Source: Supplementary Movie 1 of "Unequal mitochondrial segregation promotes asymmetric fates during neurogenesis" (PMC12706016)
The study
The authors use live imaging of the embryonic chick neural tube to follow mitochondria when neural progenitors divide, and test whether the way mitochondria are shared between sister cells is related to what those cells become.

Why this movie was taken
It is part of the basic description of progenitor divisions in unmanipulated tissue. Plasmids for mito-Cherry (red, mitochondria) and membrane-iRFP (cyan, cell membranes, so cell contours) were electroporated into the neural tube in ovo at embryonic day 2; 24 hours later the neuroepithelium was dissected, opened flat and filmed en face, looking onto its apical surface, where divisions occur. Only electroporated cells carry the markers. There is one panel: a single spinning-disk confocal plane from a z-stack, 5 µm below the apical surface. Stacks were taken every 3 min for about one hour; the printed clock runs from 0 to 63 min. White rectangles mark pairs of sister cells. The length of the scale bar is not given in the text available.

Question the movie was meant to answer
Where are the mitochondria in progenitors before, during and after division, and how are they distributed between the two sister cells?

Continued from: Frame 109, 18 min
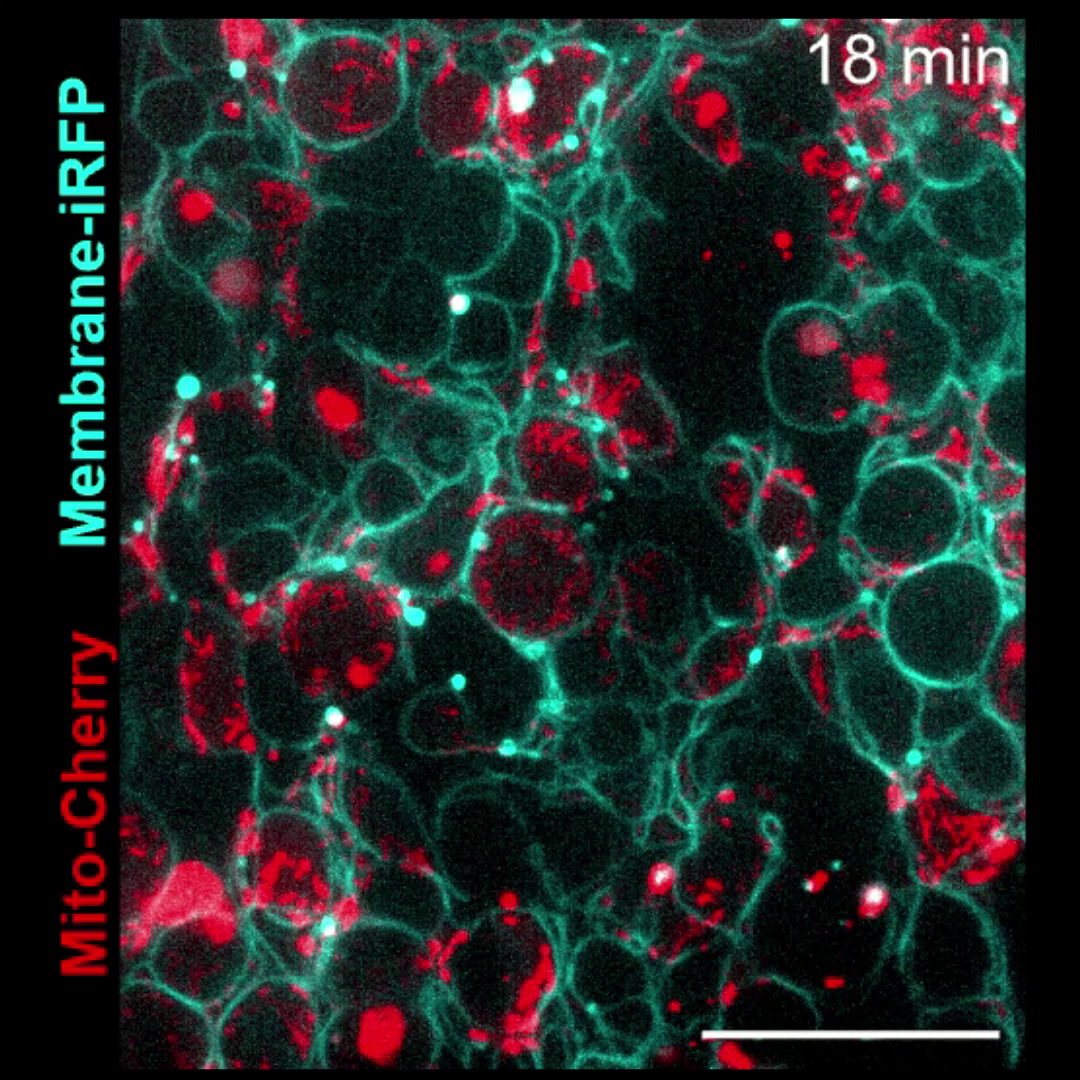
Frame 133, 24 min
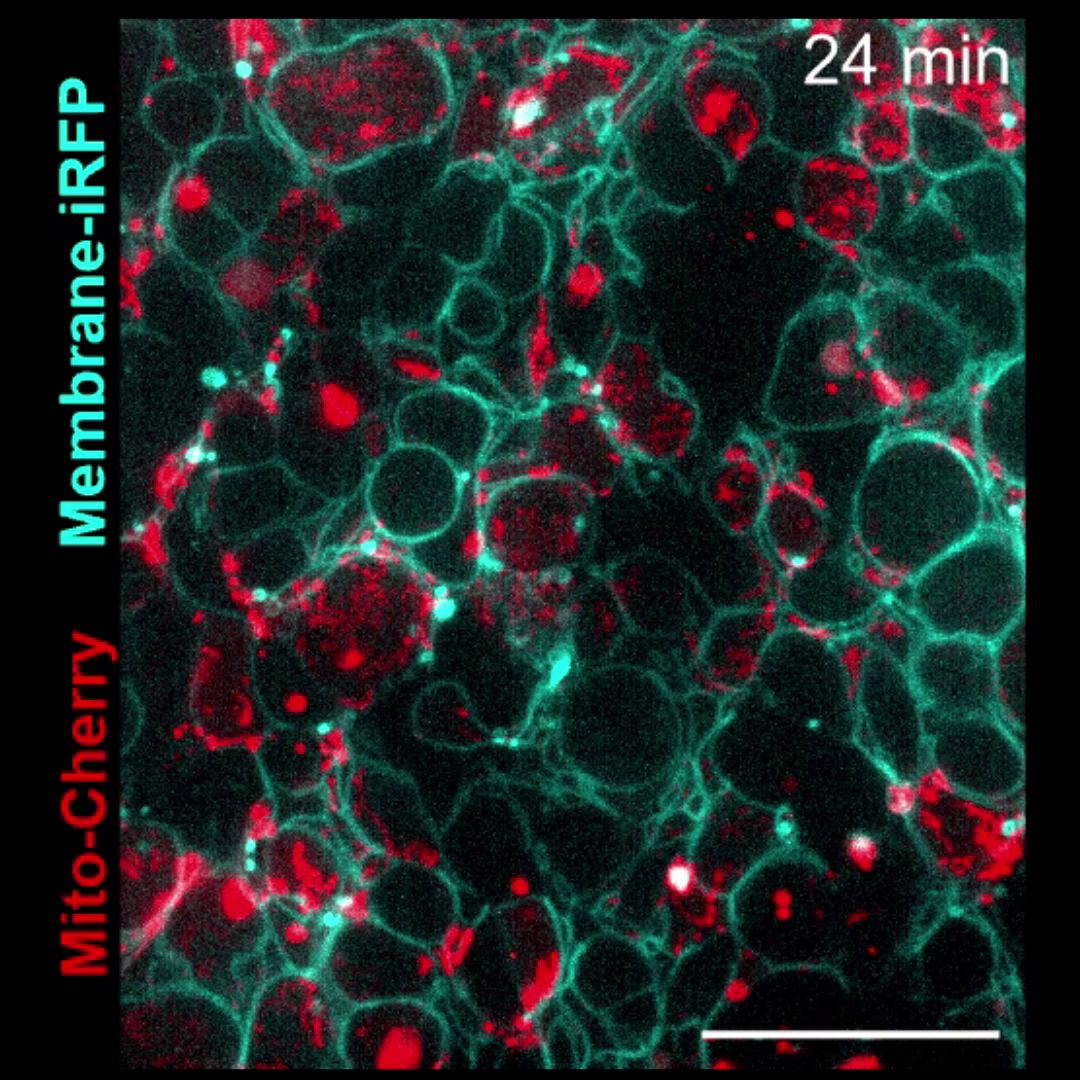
Two more progenitors go through late mitosis. The round cell below the older mid-field pair is intact at 21 min, with its mitochondria about twice as strong at the rim as in the core. By 24 min a smaller cell occupies its upper part, with mito-Cherry fragments through most of its section, and a hazy, speckled profile lies below. That profile is probably its sister, cut close to its surface, so its weaker mito-Cherry cannot be read as a smaller share. The speed suggests this cell was already well into mitosis at 18 min.

At the top edge, a round progenitor elongates between 21 and 24 min, with mitochondria across its whole section and no furrow yet. This probably marks anaphase, and resembles the elongation before the first top division.

In the compact-mass cell, membrane-iRFP now separates the two lobes. The fainter mass remains in the left sister, while bright bodies lie along the boundary, leaving their inheritance unclear. The round cell left of mid-field has not divided, but its section widens and its mitochondria move from the rim into the core, the change that preceded cleavage in the top cell, so it is possibly in early anaphase, unless the plane shifted.

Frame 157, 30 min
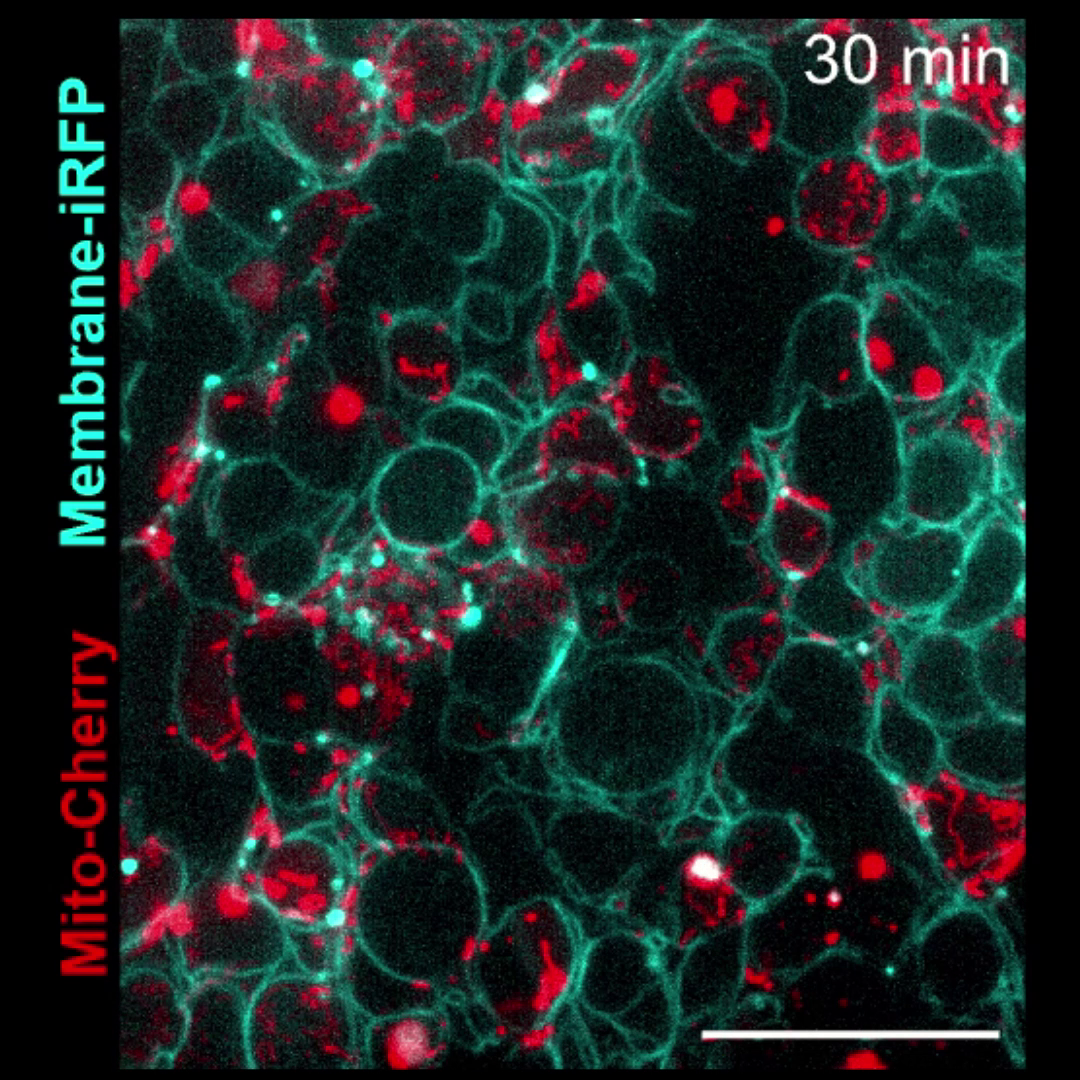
Two progenitors complete division, and each leaves mitochondria in both sisters. The elongated top-edge cell is split by 27 min into two rounded sisters, each with mito-Cherry across its section, confirming that the elongation was anaphase. The round cell left of mid-field has also probably divided by 27 min: its bright body stays in the lower profile with a cluster of fragments, while the upper one is speckled with membrane-iRFP, probably grazed near its surface, so their shares cannot be compared.

At the right, a large round cell with almost no mito-Cherry is replaced by smaller adjoining profiles, probably sisters. Lack of reporter hides its mitochondria.

In the compact-mass pair, two bright bodies now lie in the right sister, and the left sister's faint mass has gone from the plane by 30 min. These bodies may be unequally inherited, unlike the dispersed mitochondria. Near the upper right, a mitochondria-filled cell becomes rounder with a sharper contour, perhaps entering mitosis.

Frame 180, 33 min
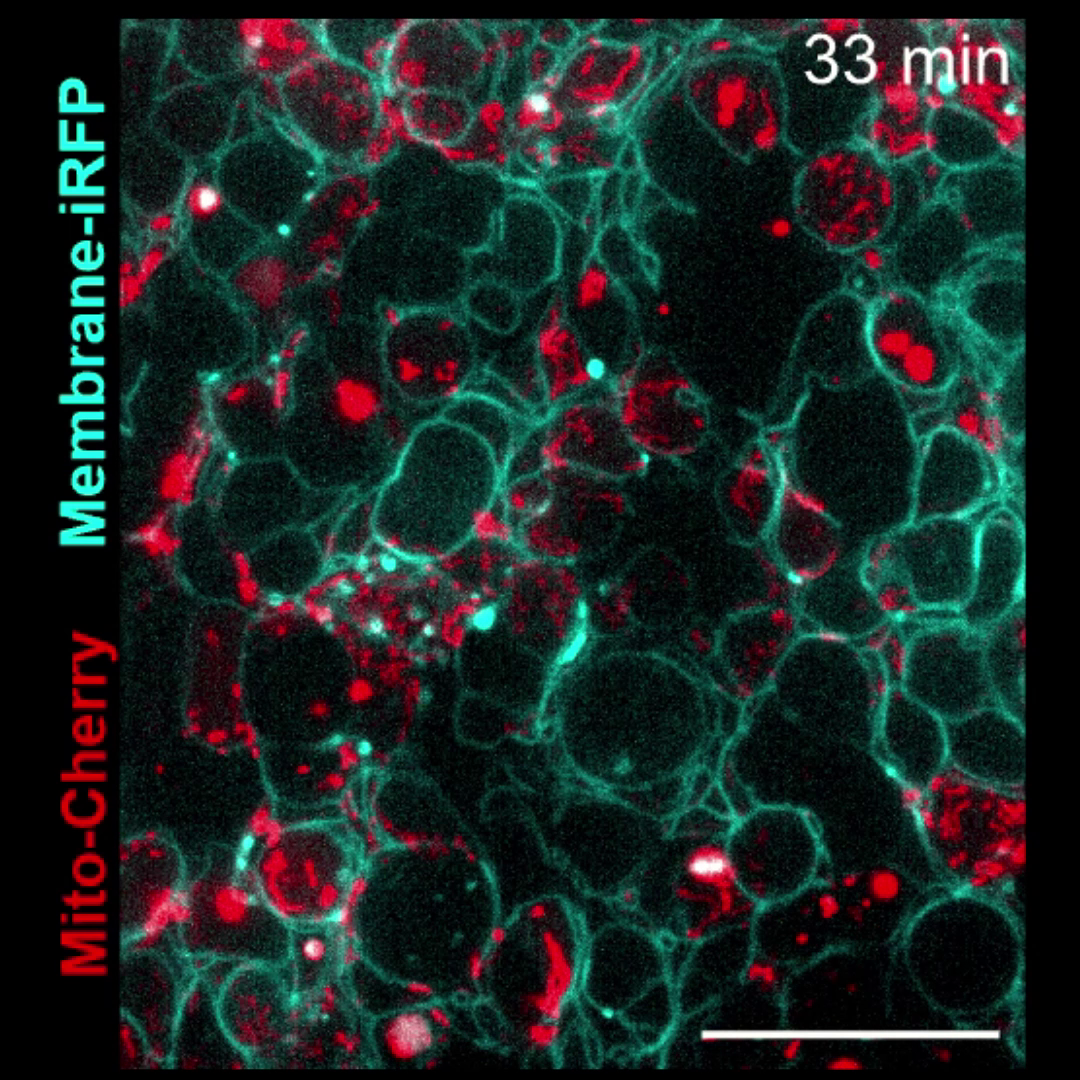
A progenitor with almost no mito-Cherry, just left of mid-field, leaves its rounded state and probably enters anaphase. Its membrane-iRFP contour was nearly circular at 30 min and is now elongated, with a shallow indentation on one flank that may be the first sign of a furrow. The shape change fits spindle elongation and cortical contraction, but because the reporter is so weak, this cell cannot show how its mitochondria are shared.

The mitochondria-filled cell near the upper right stays round and unfurrowed, with short strings of mito-Cherry across its section. This supports mitosis before anaphase and keeps it a good candidate for watching dispersed mitochondria divide.

In the compact-mass pair, the right sister's contour tightens and its two bodies come to touch, still undispersed, while the left sister holds almost no signal in this plane. That strengthens the case for uneven inheritance of these bodies, although the left sister's mass could lie deeper.

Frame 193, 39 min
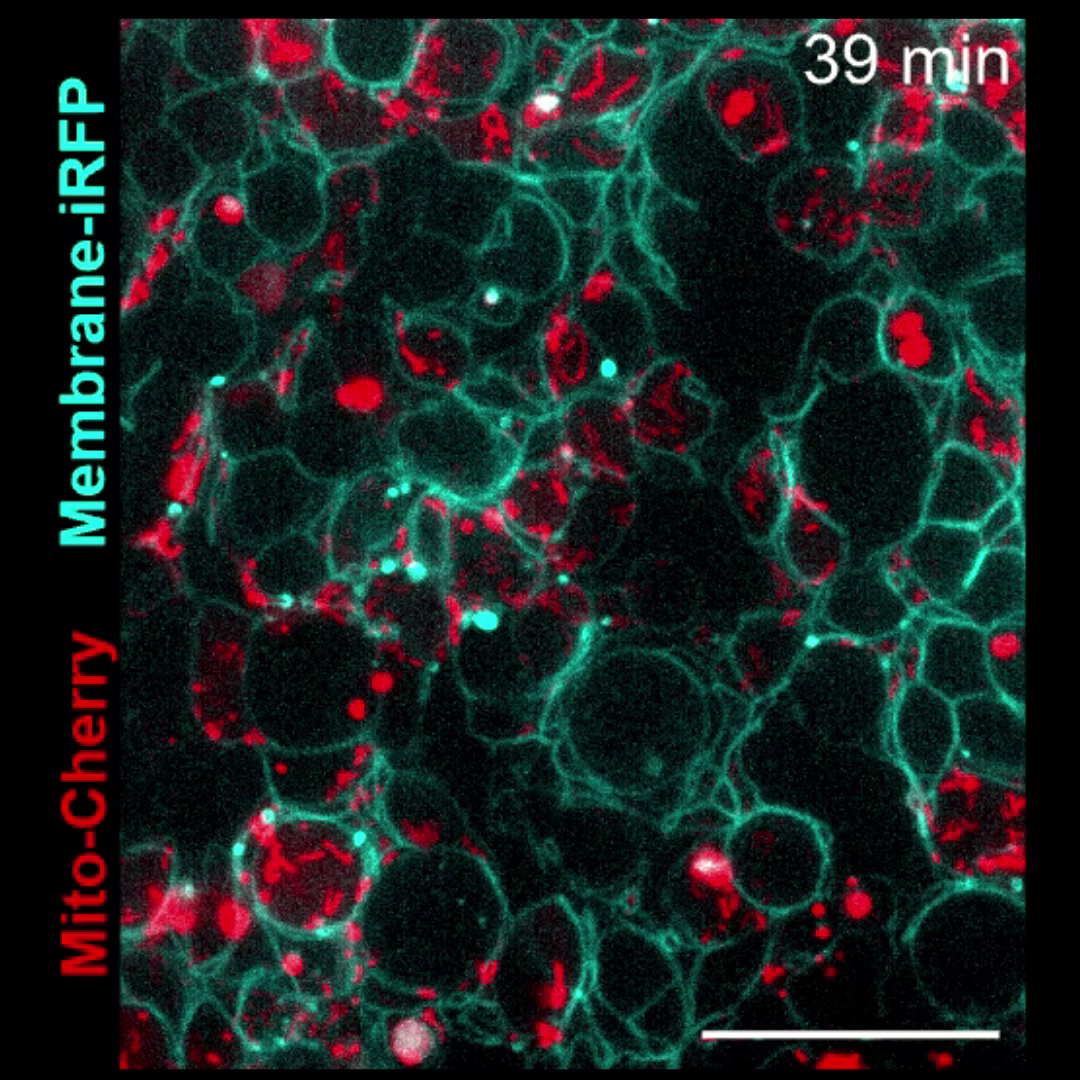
Two progenitors divide here. The nearly unlabelled cell just left of mid-field, elongated at 33 min, is split into two rounded sisters by 36 min, confirming anaphase. By 39 min the upper sister has flattened and narrow profiles occupy the lower one's place, probably because that sister changed shape or left the plane.

The mitochondria-filled cell near the upper right is more informative: at 36 min it is still a single profile, hazier and wider than before, but by 39 min two adjoining profiles lie there, each with scattered mito-Cherry fragments. They are probably its sisters, so mitochondria scattered before cleavage reached both sides; whether they were carried there or merely cut in two cannot be seen. Their contours are faint, so equal shares cannot be judged.

Near the lower left, a cell widens and its membrane-iRFP contour becomes rounder, probably through mitotic rounding, although a rising cell body would look similar. Its mitochondria are still coarse strings and clumps, so any dispersal into fine fragments may be incomplete.

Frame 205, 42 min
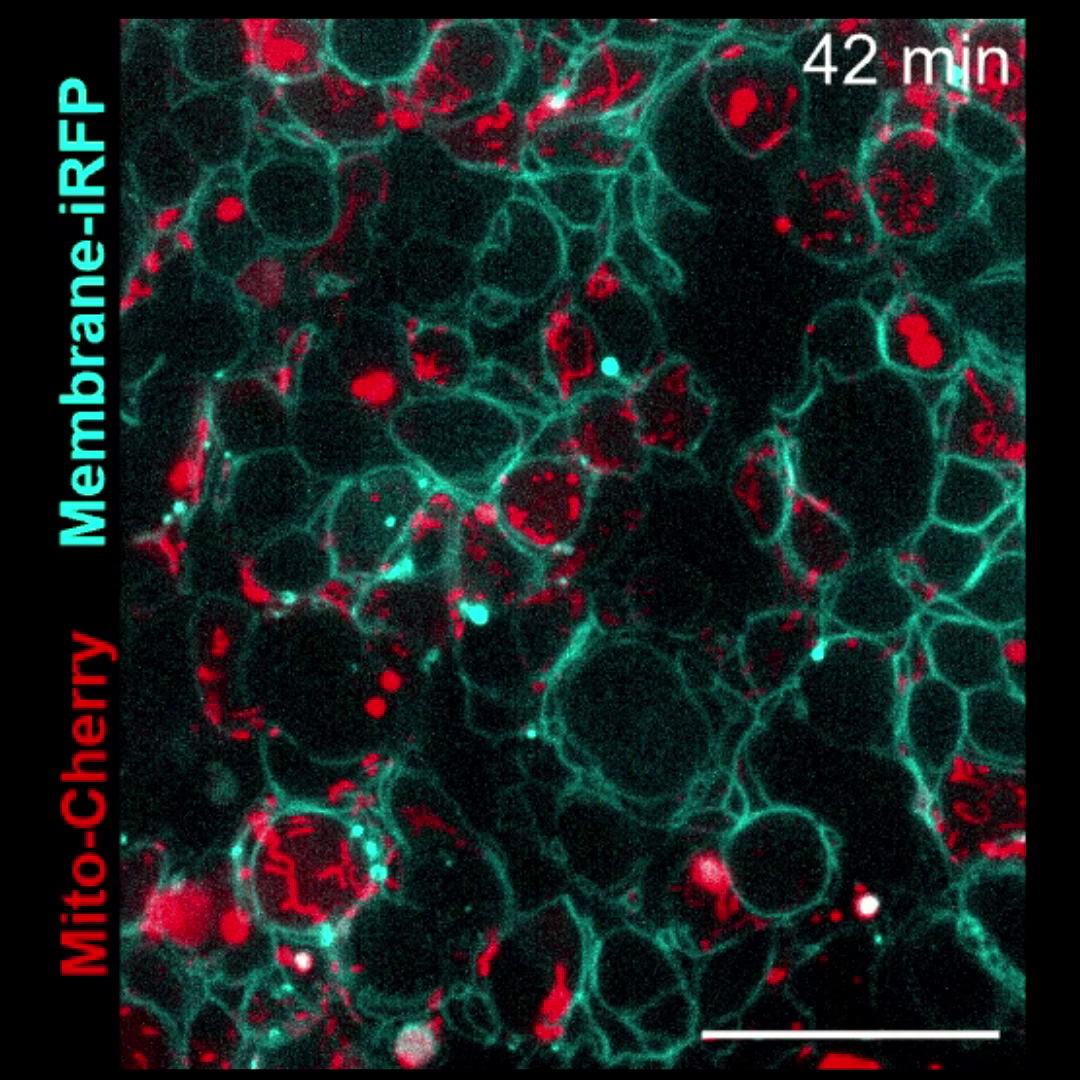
A nearly unlabelled progenitor below mid-field lengthens: its membrane-iRFP contour was close to circular at 39 min and is now an oval, about a quarter longer than wide and without a furrow, probably entering anaphase. Its reporter is too weak to show mitochondria.

A mid-field cell's round section widens by about a quarter, with mito-Cherry fragments mostly near the rim around a dimmer centre. This resembles the ring seen at 3 min and may be a rounding cell with a spindle or chromosomes in its core, although a cell body rising into the plane would widen in the same way.

The round cell near the lower left shows no furrow, and its mitochondria lie as long, bent threads across the section. Rounding therefore does not require complete fragmentation; this cell may be early in mitosis, or not yet in it.

Near the upper right, both profiles I called sisters still hold scattered fragments. The right one, however, is now larger, with a much stronger contour than its neighbour, so my sister assignment is less secure: they could be sisters cut at different depths or two adjacent cells.

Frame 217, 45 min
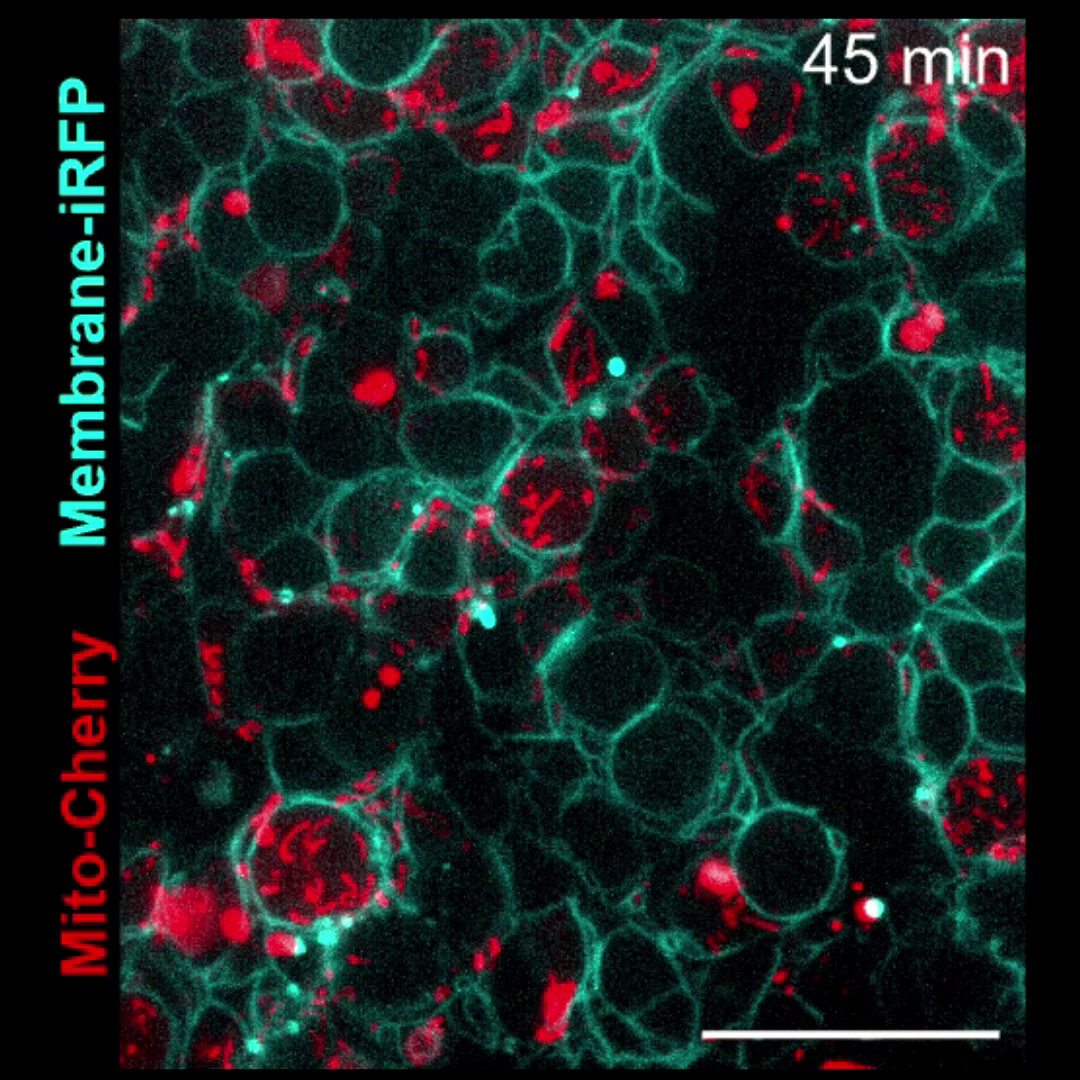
The nearly unlabelled progenitor below mid-field completes cleavage: its oval profile at 42 min is replaced by two smaller, adjoining ones separated by membrane-iRFP at 45 min, across the former long axis. Lengthening and cleavage thus took between 3 and 6 minutes, but this cell cannot show how its mitochondria are shared.

The labelled round cells have not cleaved. In the lower-left one, the long, bent threads give way to shorter, curved pieces, more of them near the rim. Its mitochondria may be fragmenting as mitosis advances, as small round mitochondria are known in mitotic chick progenitors (PMC4447341), although a shifted section could also shorten the threads. The mid-field cell has grown wider and rounder, and mito-Cherry strings now cross its centre. Because the section is still widening, the plane has probably reached a different level of the cell, so the core seen at 42 min need not have refilled. At the right edge, a cell's mitochondria become more evenly scattered, perhaps on entering mitosis.

In the compact-mass pair, the right sister's section narrows tightly around its two bodies, probably through shape change or movement out of the plane.

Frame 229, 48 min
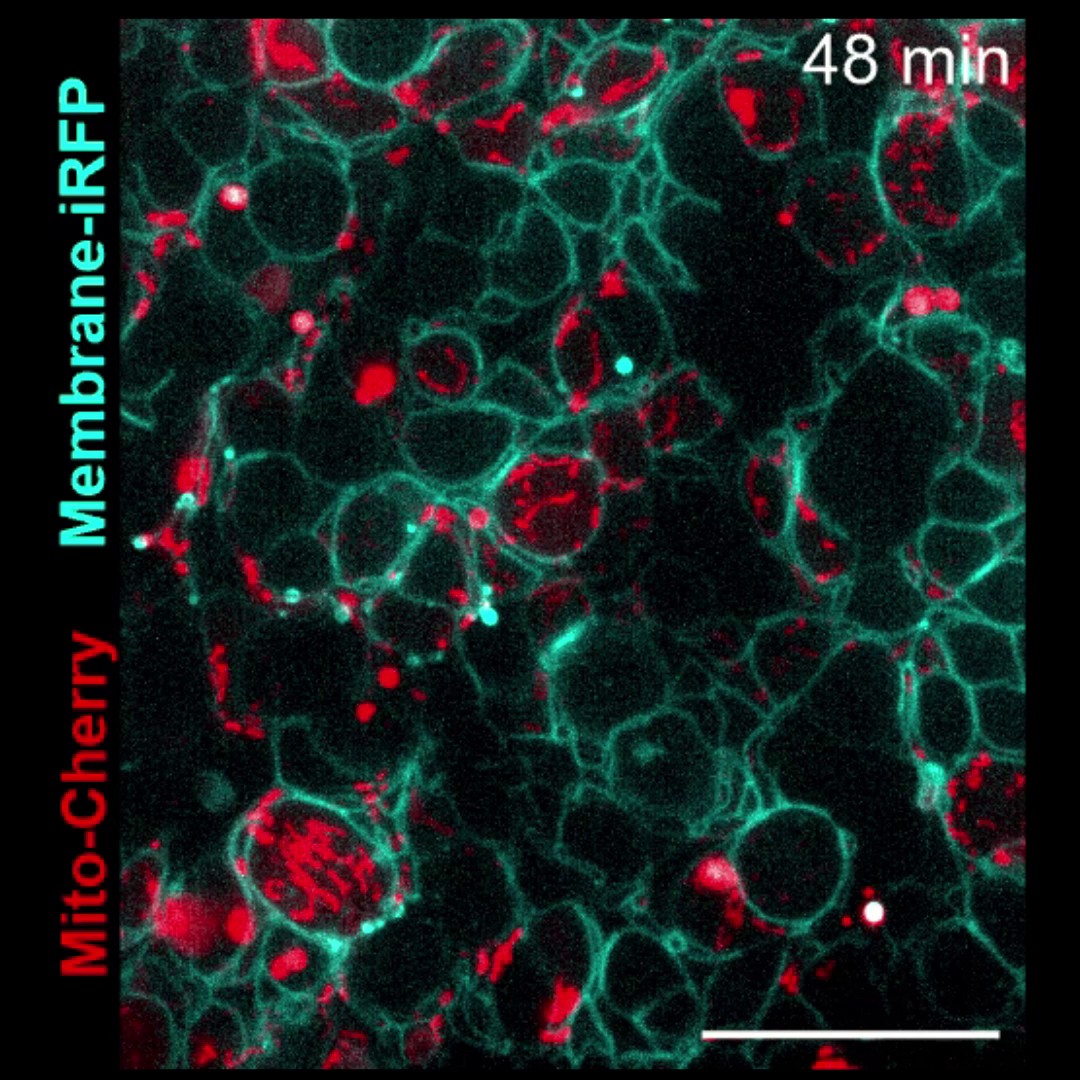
The lower-left progenitor probably enters anaphase. Its membrane-iRFP contour, circular at 45 min, is now an oval with no furrow, the shape that preceded cleavage in the top-edge cells. Its mitochondria rearrange at the same time: the scattered, curved pieces give way to dense threads across the middle, many running parallel to the cell's long axis. As chromosomes move apart, mitochondria probably enter the space between them and line up along spindle microtubules, though neither is labelled. Threads spanning the future cleavage plane would place mitochondria on both sides of it. Because they are long again, the fragmentation I proposed at 45 min is doubtful; the shorter pieces may have been threads cut by the plane.

The mid-field cell stays round, with more mito-Cherry along its rim, and the right-edge cell also shows a clearer rim, both consistent with mitosis before anaphase. The newborn pair below mid-field turns hazy in membrane-iRFP, probably grazed near its surface.

